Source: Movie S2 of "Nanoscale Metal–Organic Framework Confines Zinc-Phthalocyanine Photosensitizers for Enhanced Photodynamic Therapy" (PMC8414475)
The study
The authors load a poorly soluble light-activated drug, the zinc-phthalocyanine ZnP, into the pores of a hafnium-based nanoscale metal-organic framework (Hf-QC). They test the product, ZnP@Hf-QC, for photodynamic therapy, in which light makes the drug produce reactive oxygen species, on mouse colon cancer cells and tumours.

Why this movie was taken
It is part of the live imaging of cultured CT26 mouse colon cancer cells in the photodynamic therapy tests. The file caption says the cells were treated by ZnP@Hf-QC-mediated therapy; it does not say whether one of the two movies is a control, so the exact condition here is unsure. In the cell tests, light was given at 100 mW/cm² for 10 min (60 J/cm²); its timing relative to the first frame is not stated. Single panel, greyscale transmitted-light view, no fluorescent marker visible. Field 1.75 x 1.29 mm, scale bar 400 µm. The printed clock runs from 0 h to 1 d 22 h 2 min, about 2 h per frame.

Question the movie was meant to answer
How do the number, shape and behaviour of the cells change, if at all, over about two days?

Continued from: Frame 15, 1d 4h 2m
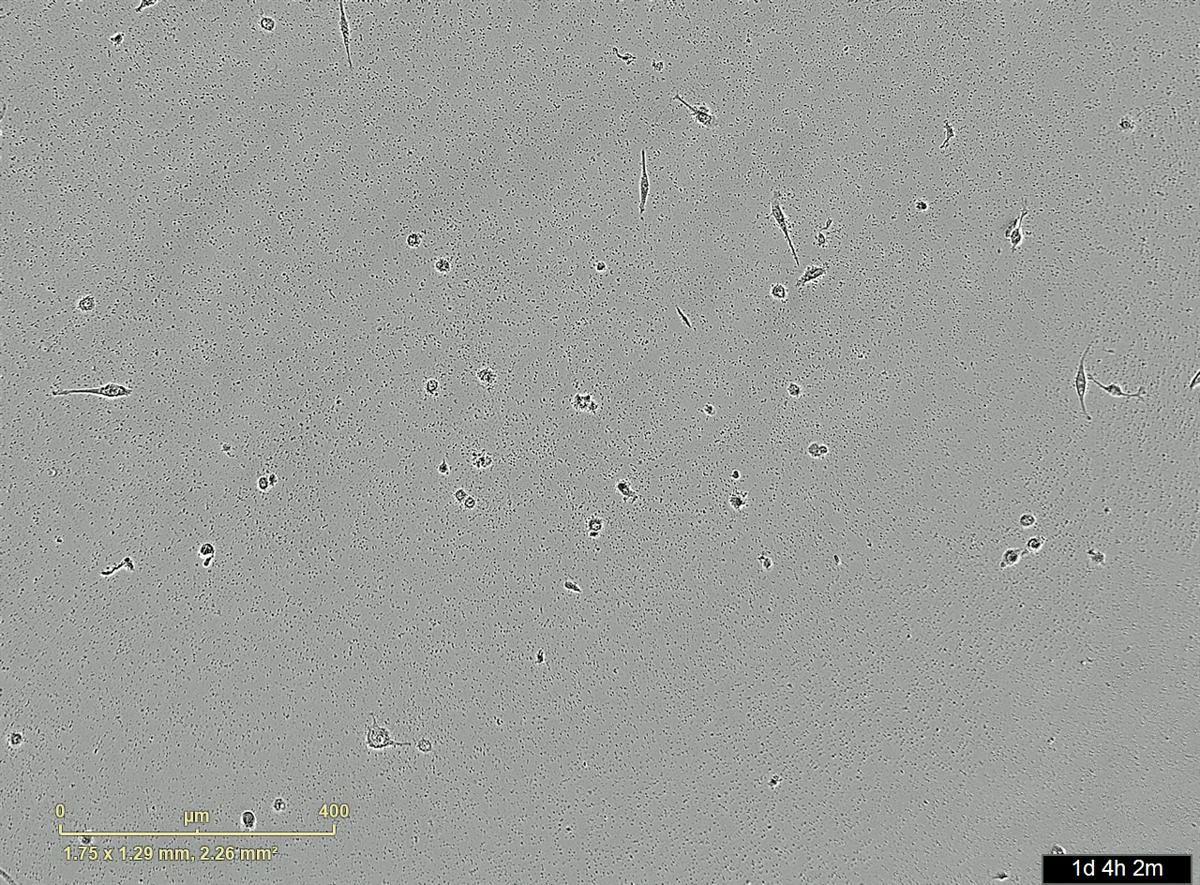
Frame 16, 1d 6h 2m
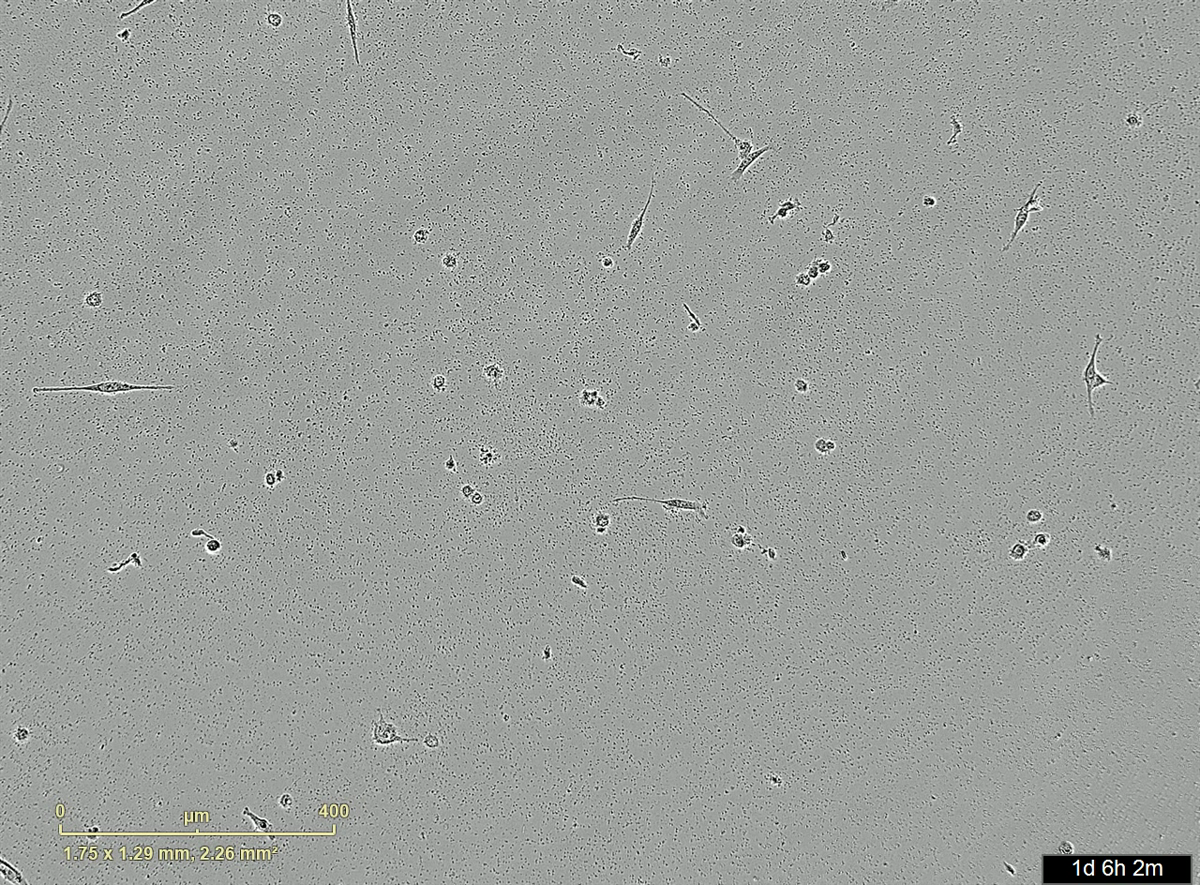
The attached CT26 survivors are still polarising and crawling, but the central cell that tore off its tail has not re-spread. It is a lumpy, rounded body close to an old remnant, either blebbing in mitosis or injured. The second central cell, compact two hours ago, has polarised into a spindle with a thin tail and is heading toward it. The abandoned sliver persists, now with a small rounded body at one end, perhaps the fragment contracting or debris sticking to it.

The left spindle lengthened from about 120 to 205 µm, anchored at both ends. The upper tailed cell advanced about 75 µm while its tail tip stayed put, and now touches a second elongated cell, either a daughter or an arriving neighbour.

Below these, the two well-spread cells are gone: a dark, contracted cell and a row of three round bodies lie there. One cell may have divided beside an old round neighbour, or broken down; re-spreading would decide.

The bottom cell has re-spread again without a clear division, weakening the mitosis reading. At the far right, the lower sister and the cell that came from the right-edge pair now overlap. Most isolated round cells remain unchanged.

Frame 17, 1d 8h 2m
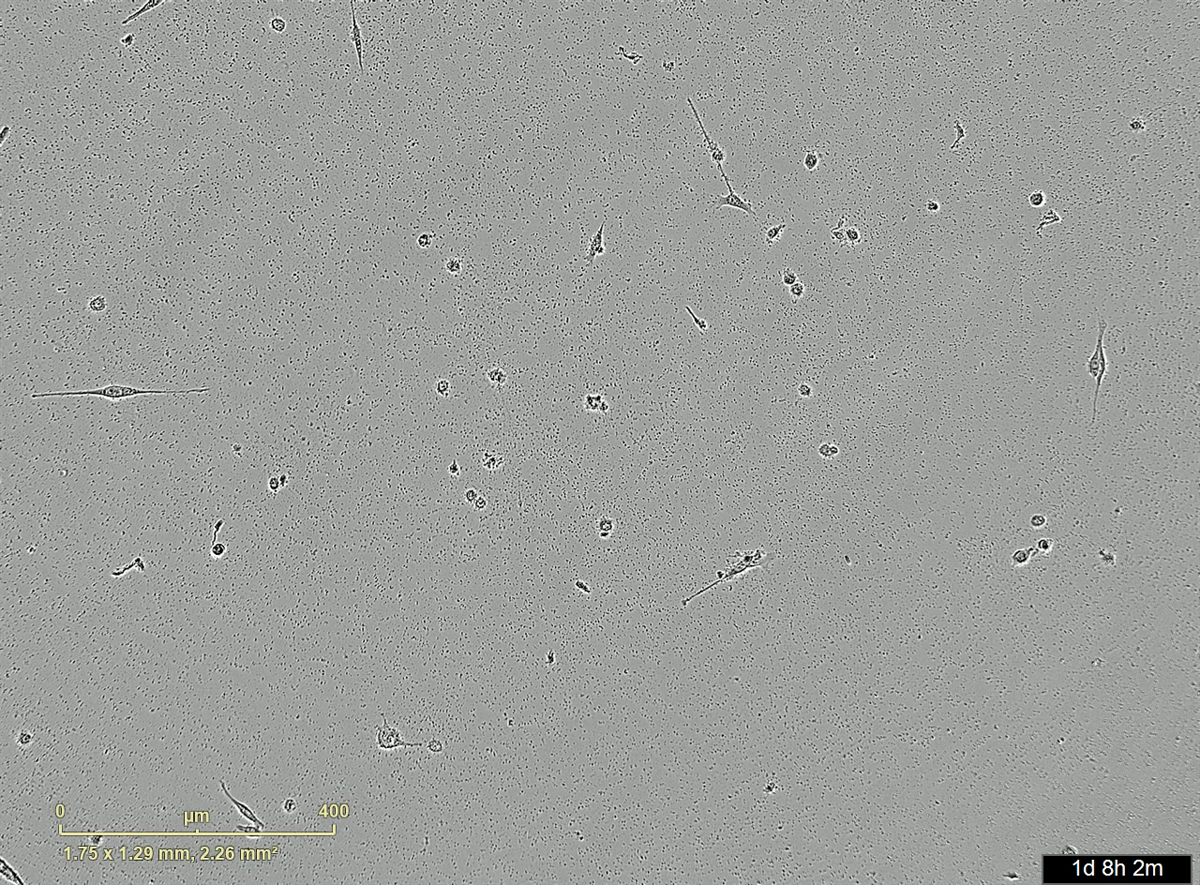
The attached CT26 survivors are still crawling and stretching, and two now appear to be running into rounded cells or remnants. The second central cell has released its old rear anchor and turned, moving about 115 µm onto the rounded cell that had lost its tail and the remnant beside it; these are no longer separate, and dark lumps lie over the front. The upper spindle has also moved, and a small round body beside it is gone while a lump sits on its flank. Sticking, overlap or engulfment could explain both; transmitted light alone cannot tell.

The two upper cells that were touching have pulled apart but remain joined by a thin strand, perhaps a retraction fibre. The left spindle reached about 255 µm by advancing one end, and the bottom cell stretched further, supporting recovery.

The upper far-right sister has collapsed from a spindle into a smooth, dark sphere beside the crinkled remnant: mitotic rounding or injury. The row of three is now a pair, with extra round bodies nearby; none re-spread, so division remains unproven.

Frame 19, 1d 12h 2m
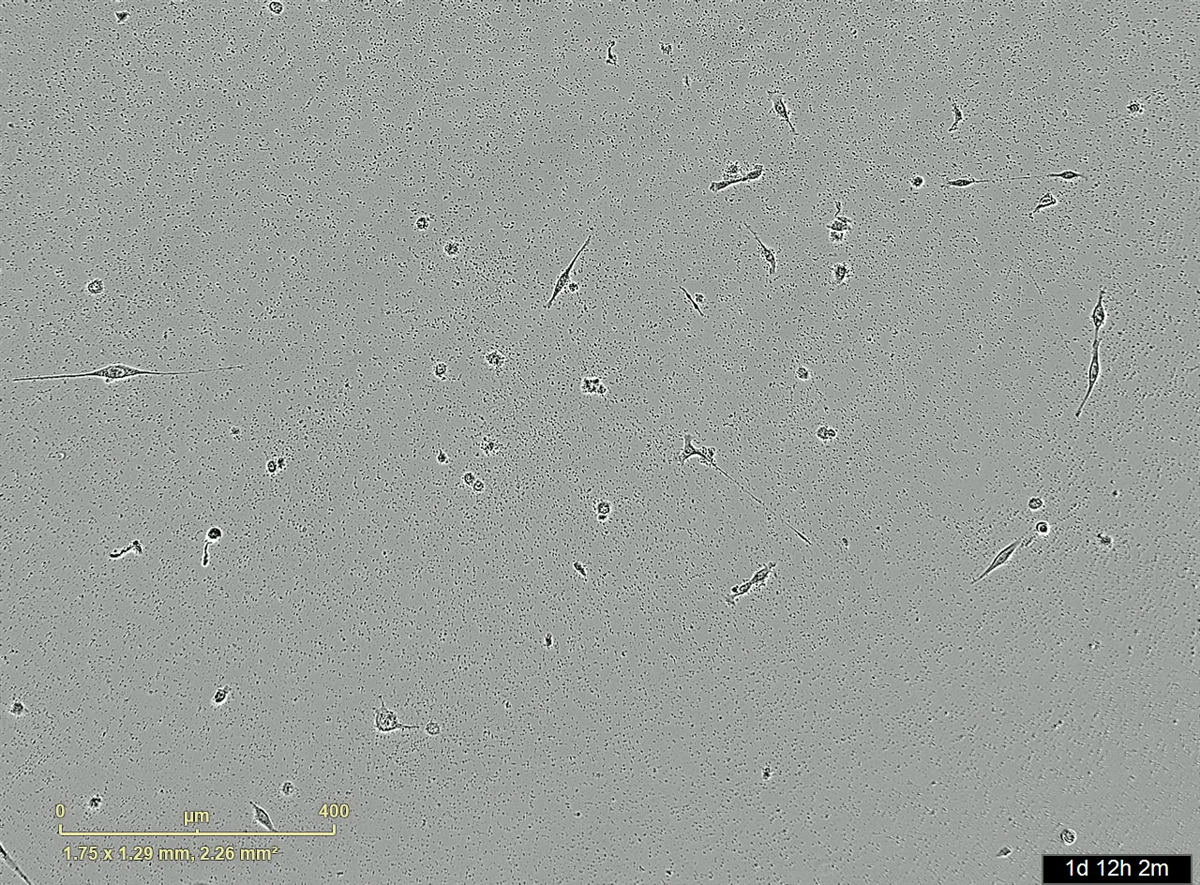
The attached CT26 survivors are still dividing, and more rounded cells prove able to re-spread. The upper far-right sister, left open as a sphere, was in mitosis: it gave way to an elongated, paired form at 34 h, then two slim spindles about 150 µm apart, still joined by a thin strand. It was born between 6 and 8 h, so its cycle took roughly a day. One of the lower-right round cells has also regained a spindle shape, while its two round neighbours have not.

The merged central bodies proved to be living cells. By 34 h they had parted into a spread cell and a rounded, blebbing one, and the rounded one is now elongated. It was therefore not dead material being engulfed, and it may be the cell that tore off its tail, dividing or recovering. The spread cell crawled about 140 µm in two hours, pulling a tail about 200 µm long from a fixed rear anchor and still carrying some lumps. The left spindle has stretched to about 335 µm around a nearly stationary body, so both ends probably pull against each other. At the far right, the two overlapping cells have parted and lie end to end.

Near the upper centre, a cell spread by 34 h beside the old crinkled body, but only rounded material lies there now; the former round pair cannot be traced reliably.

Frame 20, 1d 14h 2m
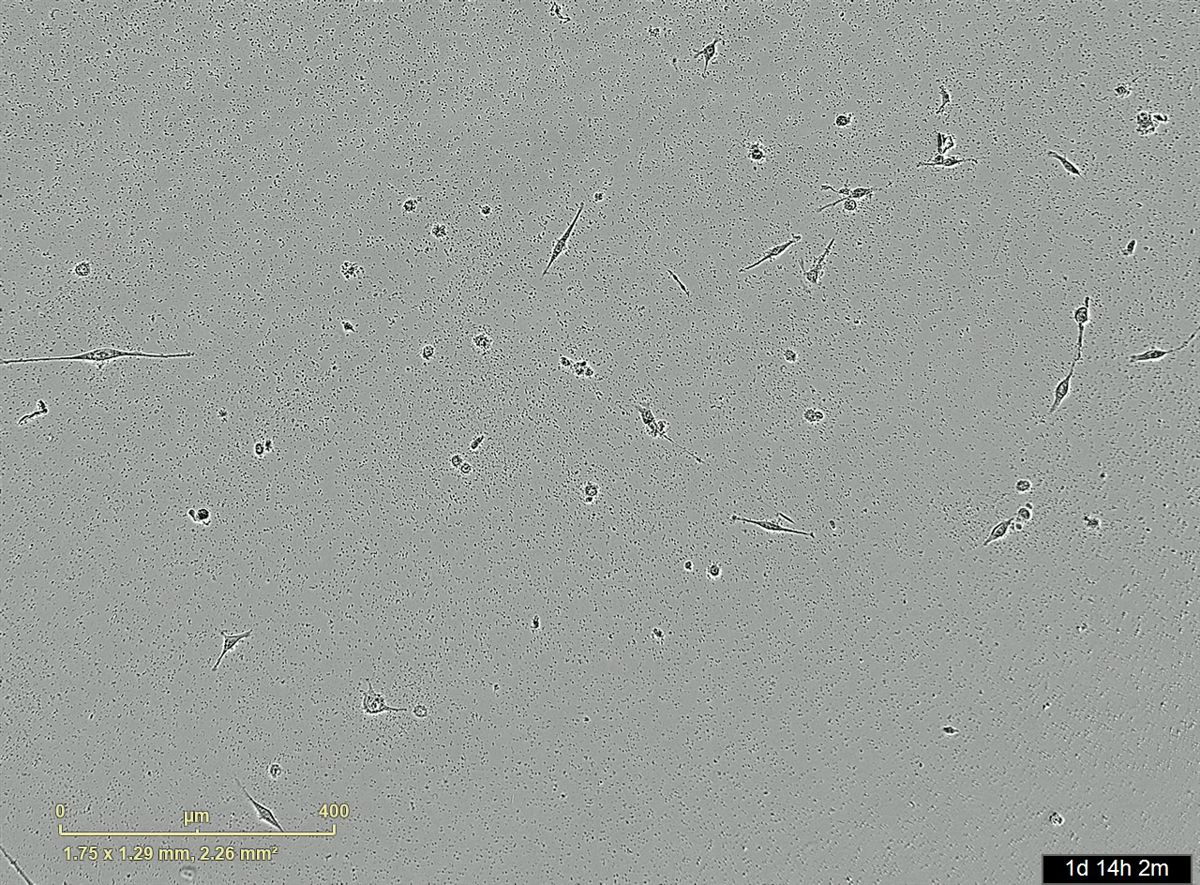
Attached CT26 survivors keep remodelling adhesions, and the crawling central cell has probably torn off its tail, as its neighbour did at 28 h. Its body advanced only about 55 µm, its tail shortened to about 70 µm, and a sliver about 25 µm long lies at the old anchor, now beside another spindle cell that probably came from the rounded, blebbing body. Rear adhesions again seem to outlast the tail connecting them to the body.

Several loose remnants shifted together by roughly 100 to 200 µm since the last frame, so the medium was probably disturbed. The hooked dark fragment on the lower left moved about 200 µm, and the small round body left the older sliver; both were only loose material. Most isolated round bodies did not move at all, so they stay stuck to the substrate even though they cannot spread.

The left spindle's right-hand end has pulled in about 55 µm around a stationary body, so that adhesion has slipped or been released. The upper-right daughters have lost their connecting strand and remain spread, supporting completed division. A compact cell at the lower left has put out three processes.

Near the upper centre, spread cells now lie where rounded bodies were, so some may have recovered, although arriving neighbours could explain this. The upper cell of the far-right touching pair is rounding.

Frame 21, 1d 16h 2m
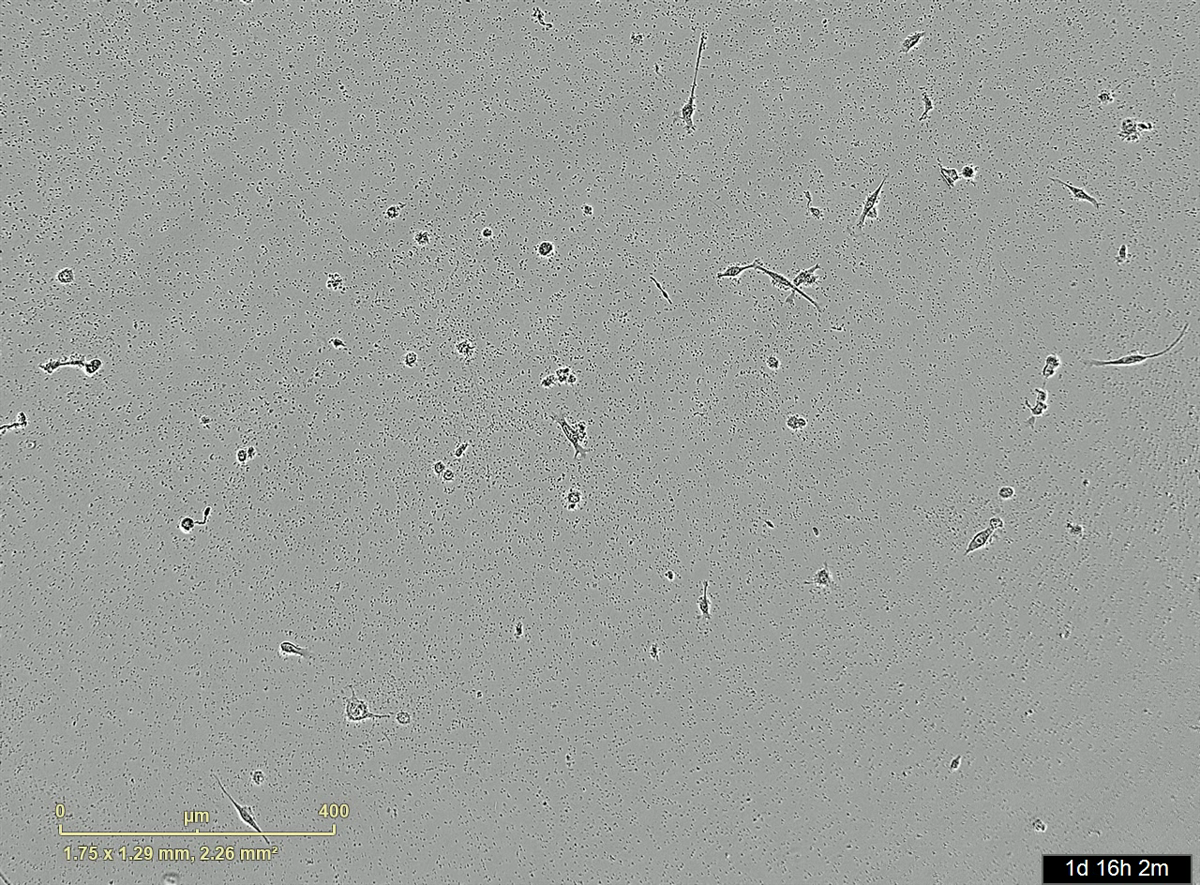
Several attached CT26 survivors have pulled in their adhesions, some probably to divide, while others keep crawling. The left spindle, about 280 µm long two hours ago, is now a roughly 90 µm pair of thick, irregular bodies joined by a strand. This could be late cytokinesis with uneven respreading, or collapse under its own tension; separation into two spread cells would favour division. The upper central spindle has rounded almost in place, as in mitosis, though lost adhesion would look similar. Both cells of the far-right pair have contracted too, the lower one into two lobes, and their fate is equally open. One of the two upper-right daughters has probably rounded beside the crinkled remnant, while the other stays spread.

The central cell has advanced a further 80 µm in the same direction and withdrawn its tail without leaving an obvious new sliver, so this adhesion probably released. The top cell advanced about 75 µm, drawing out a long tail. Below centre, a spindle stands almost where a round cell sat, probably that cell re-spreading. Three elongated or spread cells now meet where two lay near the upper centre; arrival or division could explain the third.

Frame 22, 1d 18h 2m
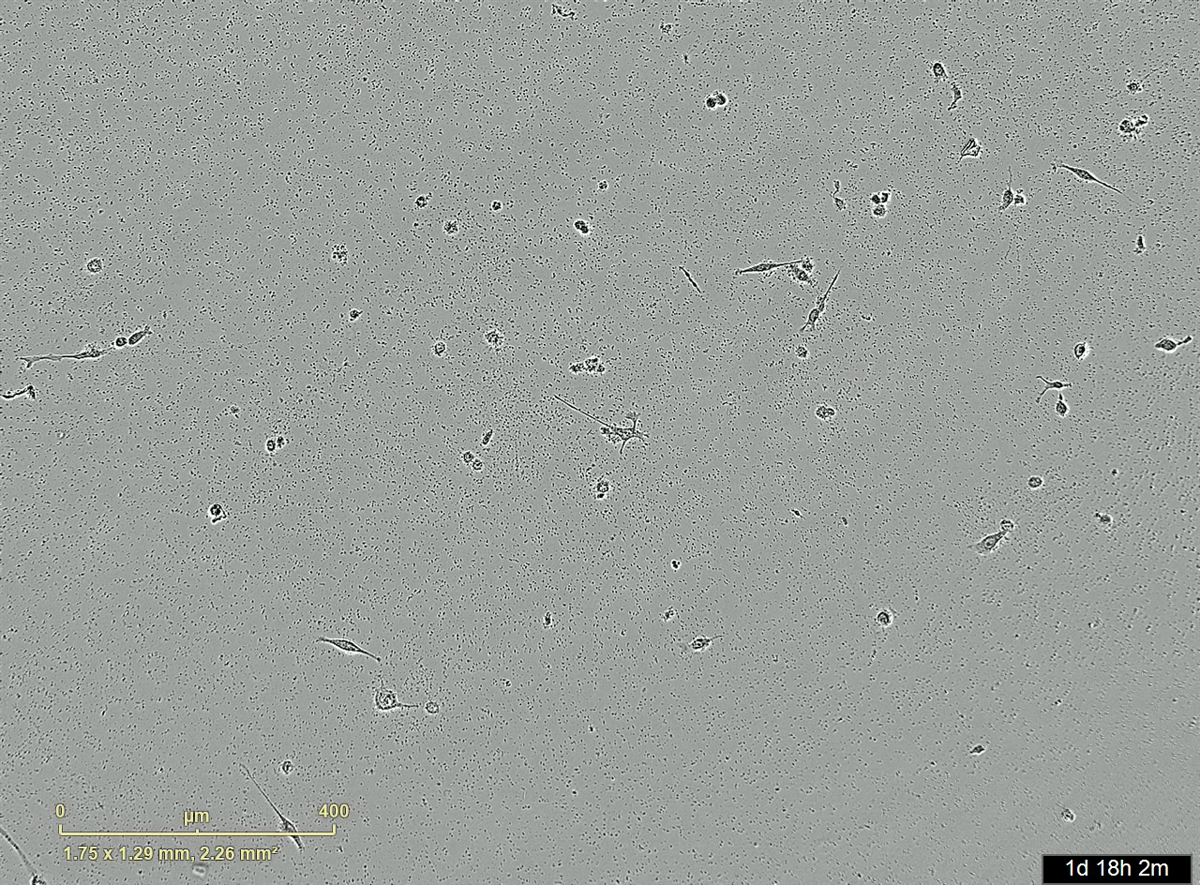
The surviving CT26 cells are still entering division in several places, which treatment-induced damage, if any, has not prevented in this group. The left spindle's contraction now looks like division: its two bodies have separated, and one has re-spread to about 125 µm while the other is short, with a small round body between them. The upper central cell that rounded in place is now dark and two-lobed, favouring mitosis over lost adhesion. The top cell has withdrawn its roughly 120 µm tail and become two touching spheres, probably early daughters. Right of the upper centre, a spindle with a round body at its side has given way to three round bodies; it may have divided beside that old companion, but fragmentation remains possible. In the far-right pair, the two-lobed lower cell is now a spread cell with processes and a small round cell, probably daughters, while the upper one stays round. The upper-right daughter that had rounded is putting out a process again.

Meanwhile, the central cell has reversed: it put out several arms on its former rear side and moved back about 30 µm, leaving a thin process about 100 µm long behind it. The compact lower-left cell has stretched into a spindle, and the bottom cell has advanced about 30 µm from a fixed tail tip. The cluster near the upper centre has loosened, one spindle now standing apart. Most isolated round cells remain unspread.

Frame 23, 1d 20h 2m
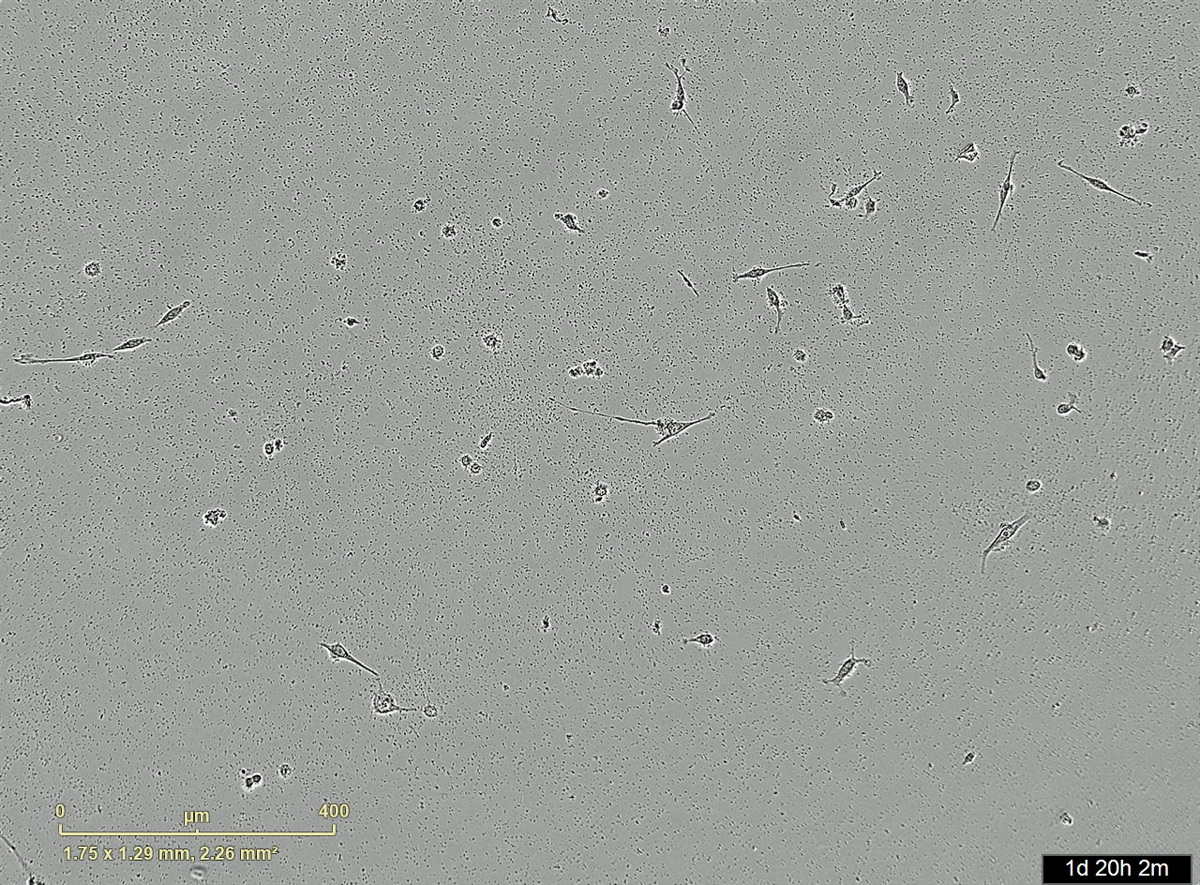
CT26 survivors are leaving the rounded state and rebuilding adhesions, while at least one more cell appears to enter division. On the left, both products of the earlier contraction and the small round body between them are now separate, elongated cells. That body was therefore probably a living cell, and one division cannot explain all three. Right of the upper centre, one of the three round bodies has become a spindle and another has pointed processes, favouring division beside the round companion over fragmentation. Farther right, the upper-right daughter that had rounded has re-spread into a long spindle, and the two lower far-right products have moved apart with processes of their own, supporting division. Their upper neighbour is still compact and lobed after four hours, so it is arrested or injured.

The top pair has been replaced by an elongated, process-bearing form about 50 µm away, although two daughters are not distinct. The upper central cell is re-spreading as one irregular body, so its division remains unproven. The bottom cell has withdrawn its tail and probably become the two round bodies near the old tail tip, consistent with mitosis.

A round cell below centre has probably re-spread, while the central cell moved a further 60 µm and now stretches between long arms. On the lower left, an isolated dark round cell has broken into a cluster, suggesting apoptosis.

